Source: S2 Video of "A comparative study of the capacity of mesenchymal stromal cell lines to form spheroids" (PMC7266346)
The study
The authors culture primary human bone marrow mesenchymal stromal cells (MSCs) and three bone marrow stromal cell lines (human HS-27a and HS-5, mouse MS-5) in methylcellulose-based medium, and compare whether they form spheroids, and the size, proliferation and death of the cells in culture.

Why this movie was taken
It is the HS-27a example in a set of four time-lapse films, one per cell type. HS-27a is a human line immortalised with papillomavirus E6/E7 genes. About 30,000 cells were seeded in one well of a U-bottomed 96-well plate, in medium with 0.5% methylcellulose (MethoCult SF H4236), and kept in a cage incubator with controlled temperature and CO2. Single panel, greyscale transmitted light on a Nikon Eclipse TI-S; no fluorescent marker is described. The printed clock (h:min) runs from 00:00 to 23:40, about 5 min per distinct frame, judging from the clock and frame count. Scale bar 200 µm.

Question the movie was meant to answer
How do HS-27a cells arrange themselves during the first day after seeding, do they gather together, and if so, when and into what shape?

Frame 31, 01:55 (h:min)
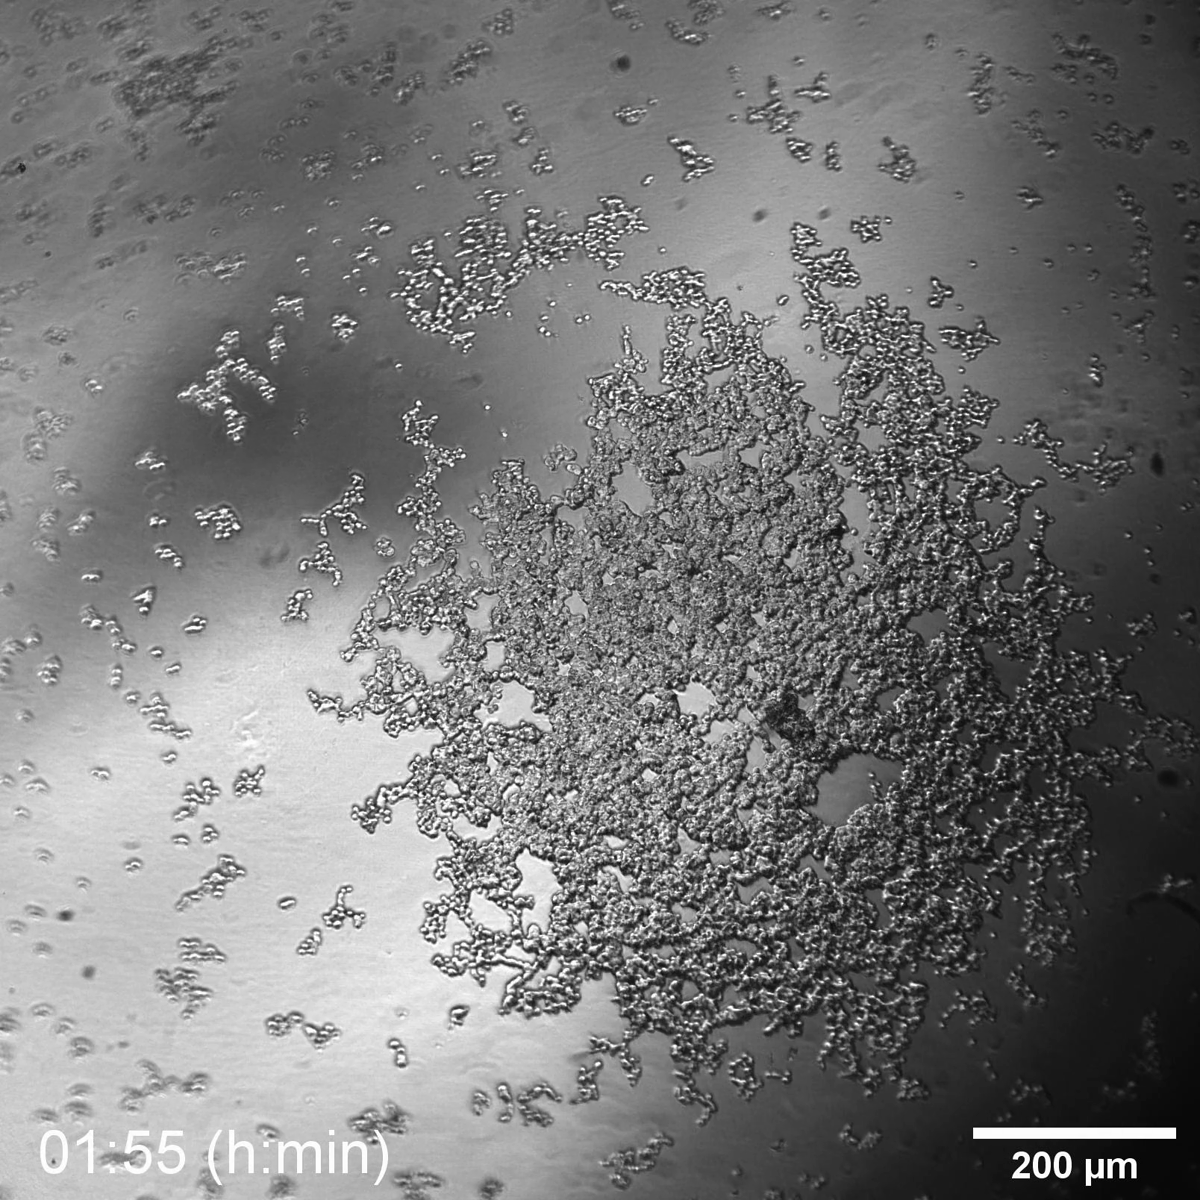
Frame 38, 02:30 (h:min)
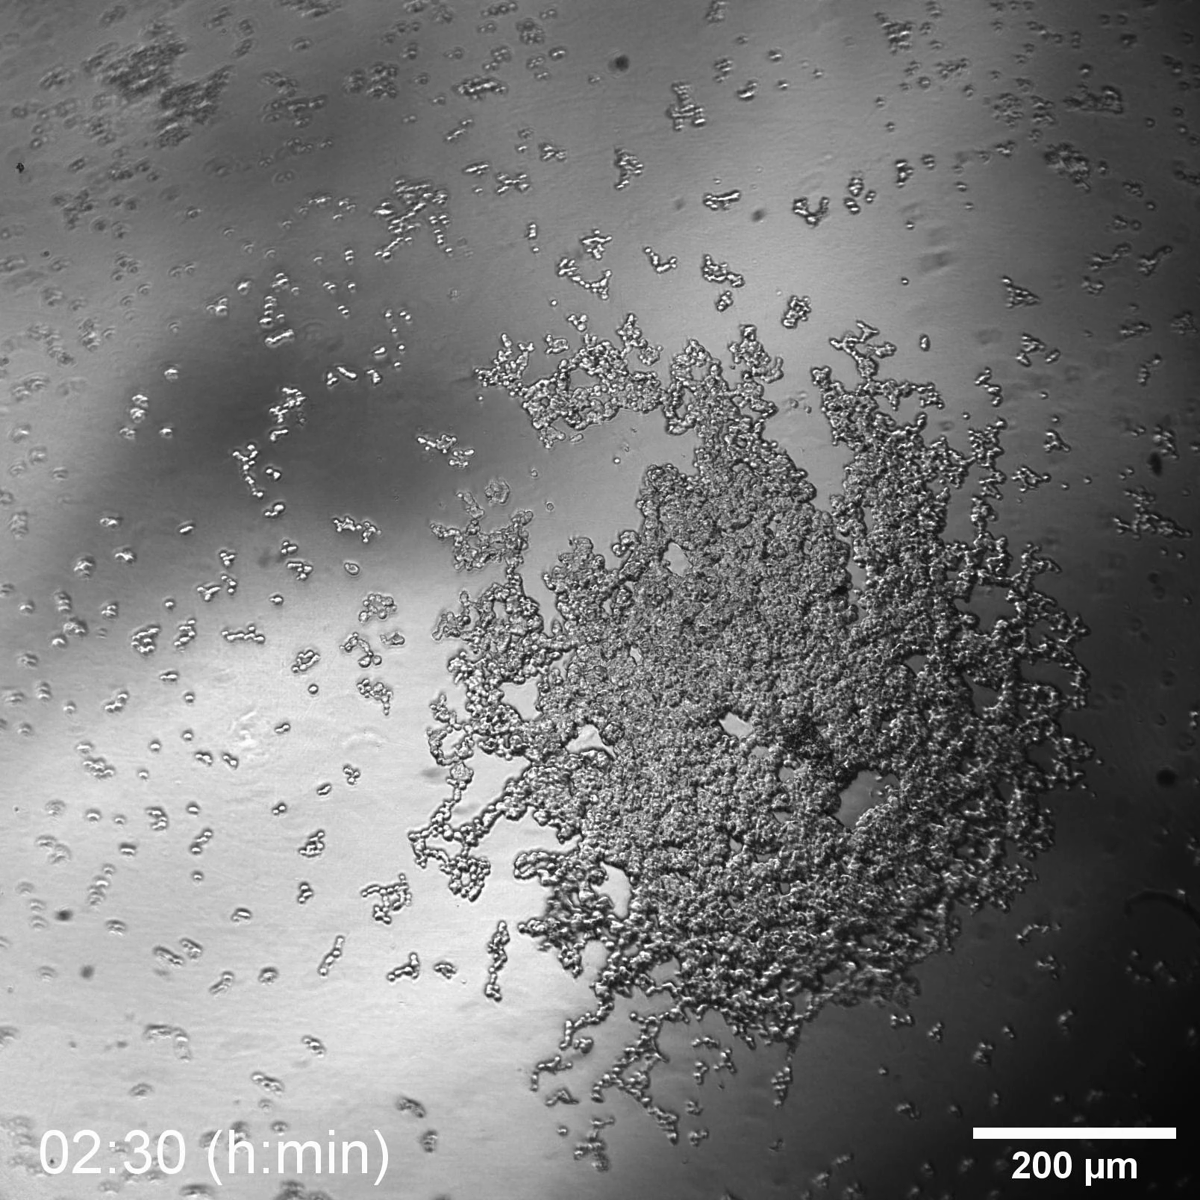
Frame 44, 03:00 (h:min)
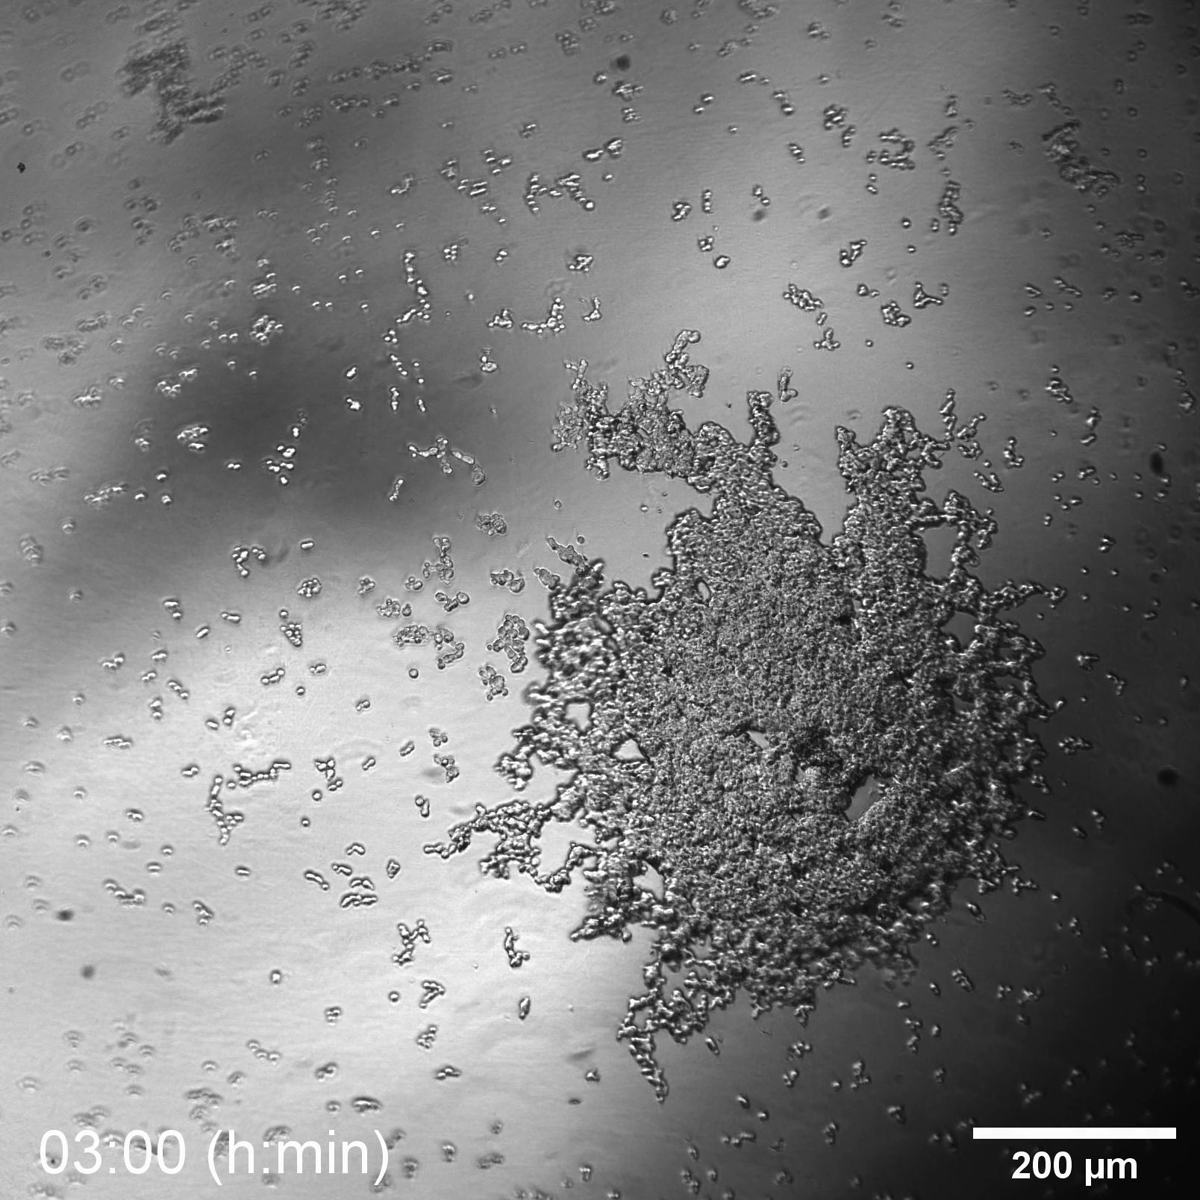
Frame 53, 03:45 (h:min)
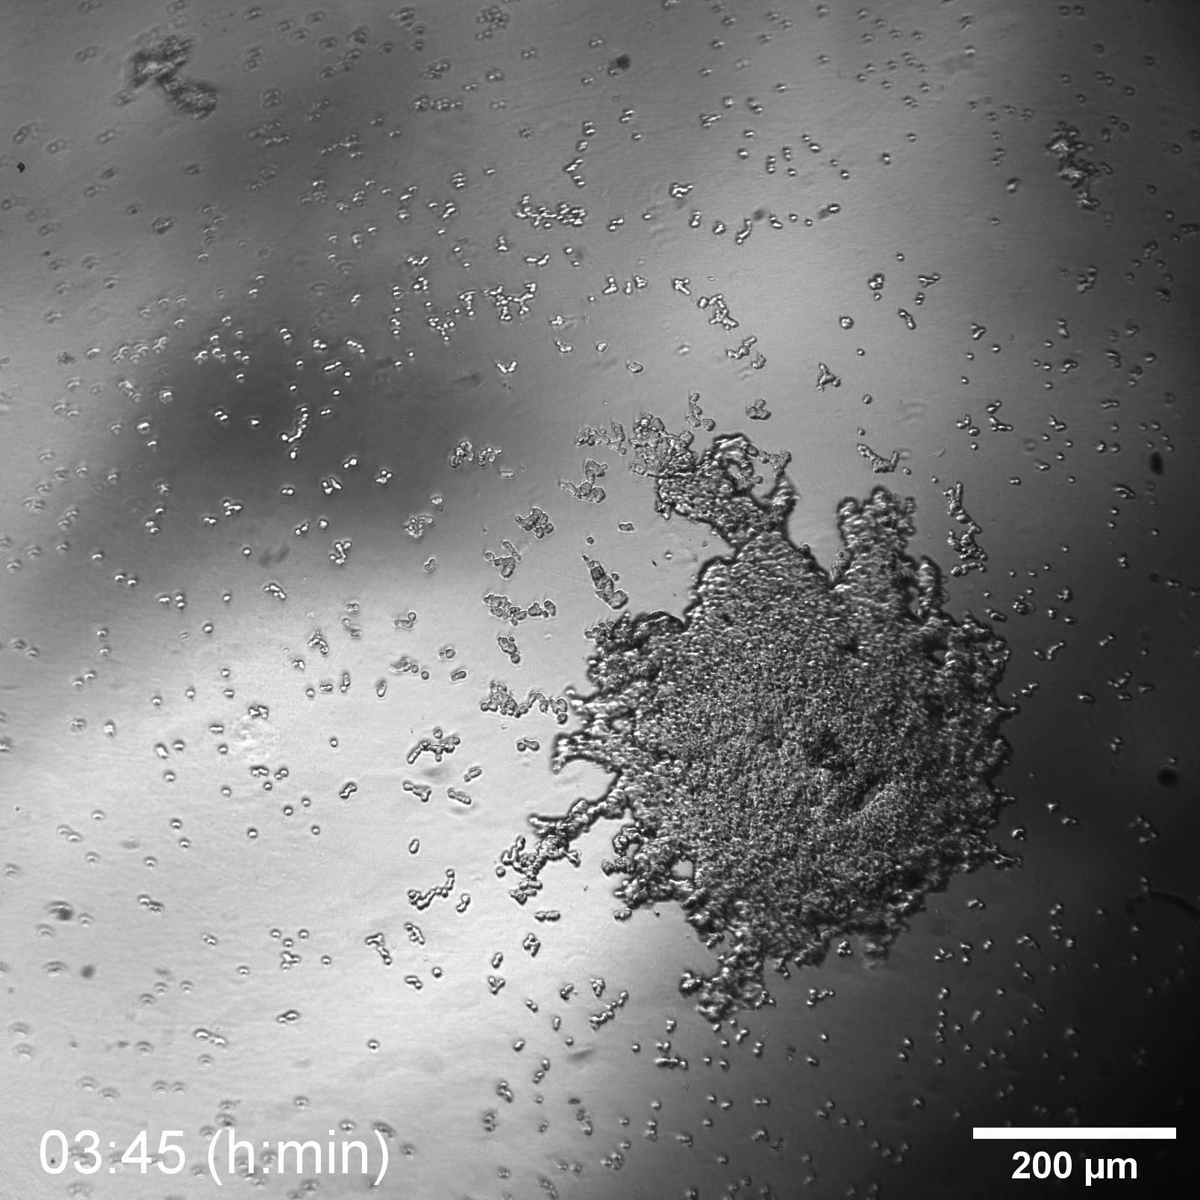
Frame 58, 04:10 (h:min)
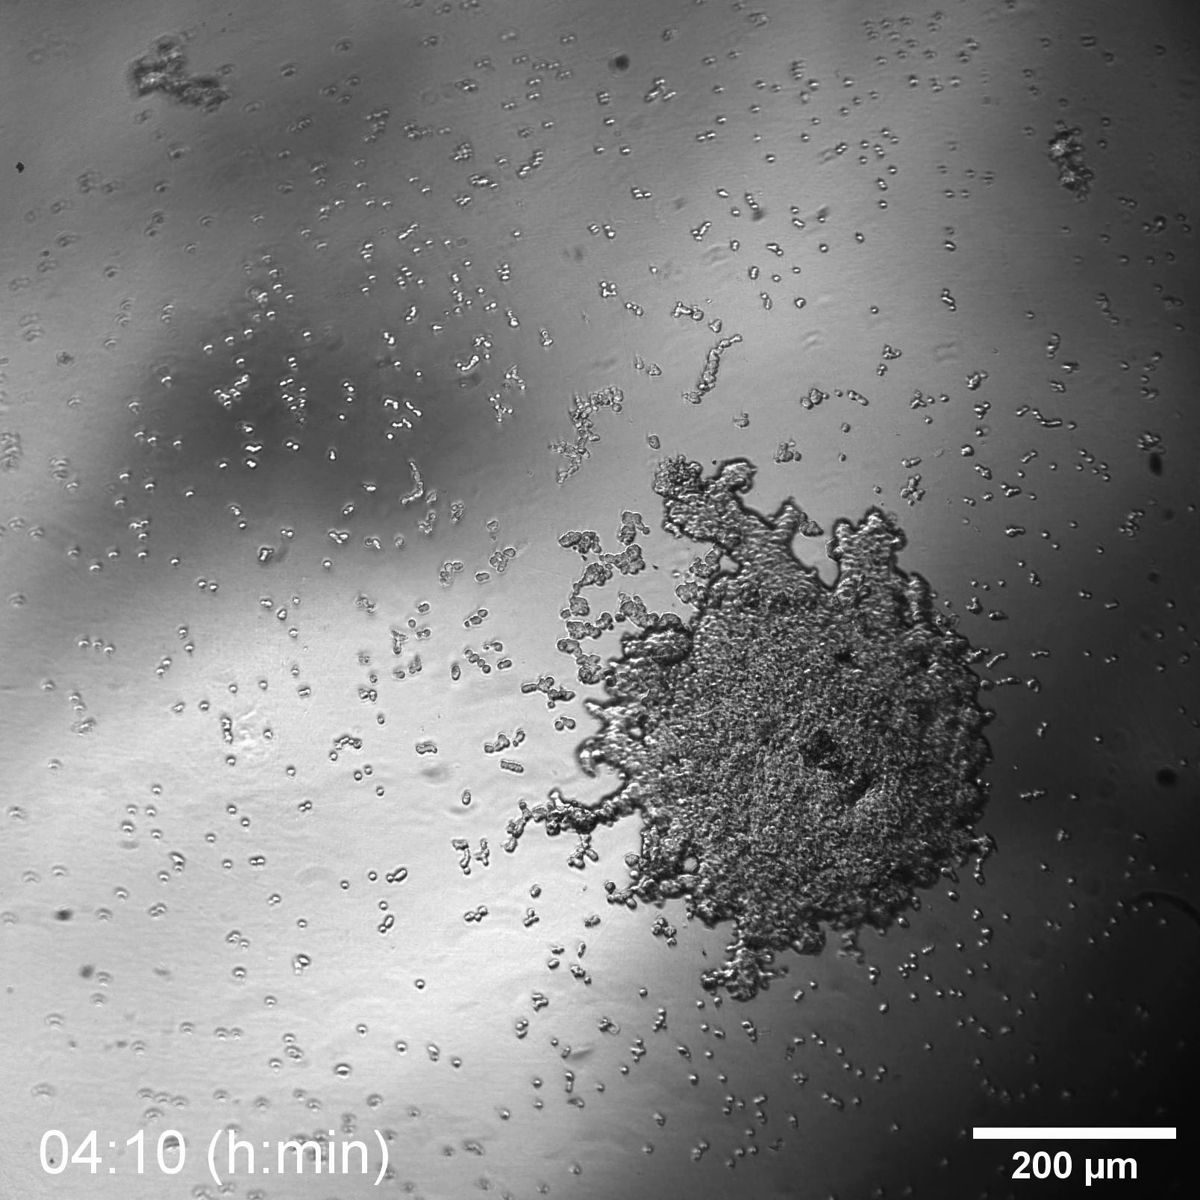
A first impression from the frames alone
The sheet loses far more area than its holes can supply, yet shows no broad folding. Seen in frames: the noted shrinkages (about 20%, 15% and 17% in each direction) multiply to a sheet with roughly a third of its 01:55 area by 03:45, although cells are still joining. Holes at 01:55 occupy only a minor part of the sheet by eye, and the interior stays evenly granular, with folding obvious mainly at the left rim. Inference: hole closure cannot pay for this loss. Cells must be moving out of plane almost everywhere, the sheet must have started loosely packed, or the cells must be shrinking. Even intercalation of round cells into several layers, without visible ridges, would be an unusual way to make a spheroid compared with rim folding or coalescing balls.

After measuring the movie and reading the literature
Flat cell sheet shrinks evenly into a ball
In one film, the inner part of a flat sheet of human marrow cells shrinks evenly to a third of its area in under two hours, and closing gaps explains only a few percent of the loss; the sheet probably thickens, as flat cell discs are known to do, but its thickness cannot be seen here.

Thickness is the quantity this claim needs, and the film cannot show it. The proposed substitute, granule spacing, failed: peak counts do not respond to a shrunken image, and autocorrelation width, which falls 15%, is dominated by blur. Darkening is also weaker than threefold thickening would simply predict. What follows is therefore a solid measurement of contraction and an inference about where the cells go.

The contraction is real. In one HS-27a aggregate, 195 of 195 interior points tracked from 01:55 to 03:45 show the area falling to 0.337, nearly equally in both directions, with points keeping their arrangement to about 2 px. Tracking forward and back returned 54 of 56 points to within 10 px, and synthetic films with no motion and with a known shrink were recovered exactly to three decimals. Resolved gaps occupied only 2-4% of that interior at the start, while cell-covered area fell 65%. Loose cells nearby did not shrink at any of four thresholds, although cells inside the sheet could not be sized.

Broad folding is not seen. HS-27a had no dark rim in 5 of 5 frames profiled, whereas MS-5, the visible case of rim thickening, had one in 3 of 3 (images). Slight curling at the left edge and seams at closed holes are present in HS-27a. Thickening across the interior, with some tighter packing, is my best reading at about 65%; packing as the main cause remains possible at about 28%. A rough volume estimate suggests the sheet was already more than one layer deep at 01:55, which weakens the reader's picture of one layer becoming several. Single-cell intercalation and the force behind the contraction are untested.

Interior contraction also occurs in 3 of 3 other movies on surviving tracks, but the even profile does not: primary MSCs show a dark ring with a paler core and HS-5 a graded profile.

The source describes a flat multilayer disc contracting into a sphere for MS-5 only, and gives no early strain or thickness data in the text and figures I examined. Side-view imaging of DU 145 cells already shows a thin disc gaining height as its footprint falls. This is a measured new case of a known kind. The HS-27a and MS-5 contrast rests on one well each and would need replicate wells with z-stacks or side views.

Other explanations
1) Tighter packing of a loosely packed raft: likely contributes; as the main cause about 28%. For: texture width falls 15% and darkening is modest. Against: alone it needs about 1.7x closer spacing in both directions.
2) Hole closure as main cause: excluded for resolved holes, 2-4%.
3) Cell shrinkage as main cause: about 3%. Loose cells do not shrink at any of four thresholds; sheet cells unmeasured.
4) Rim folding as main route: about 3%. The rim test finds the visible case, MS-5 (0.24 at the rim, 0.52 in the core, frame 53), and is flat at about 0.6 in HS-27a. Against this rejection: slight curling at the left rim and a few dark seams at closed holes do exist.
5) Tracking, drift or magnification artefact: about 1%. Round trip and synthetic controls pass. The aggregate slips about 100 px between frames 58 and 59 while a debris spot stays put, after this window.

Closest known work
Nearest, opened at passages: PMC11820107 (eLife 2025), side view of DU 145 cells; the thin cell disc packs and height increases as its x-y size decreases. Same: flat disc thickening into a spheroid, with height measured there. Differs: prostate cancer cells, agarose wells, about 60 h. What is left as new: the in-plane strain and gap budget for one HS-27a disc, and its even profile beside the MS-5 rim.
PMC7266346 (source, opened): multilayer disc contracting into spheres, said of MS-5 only.
PMC7370299 (opened at passages): adhesion then contraction in ovarian cells, area only.
PMC6023212 (opened at passages): automated monitoring of aggregation; no thickness or strain in passages seen.
PMC6329783, PMC7787963: search abstracts only.

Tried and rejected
Granule peak counts and spectral wavelength: fail the shrink control. Autocorrelation width: blur-dominated. Brightness as thickness: qualitative only, and it argues mildly against threefold thickening. Backward tracking before frame 26: too many outliers. Tracking from frame 22: 65 of 121 points. Tracking after frame 59: 3 of 43 points. My first draft grouped HS-5 and primary MSC with HS-27a as lacking a dark rim; the primary MSC profile has a dark ring and paler core, so that grouping is withdrawn. Absolute micrometres are avoided: by the printed bar the final ball is about 240 µm, against about 300 µm in the paper.

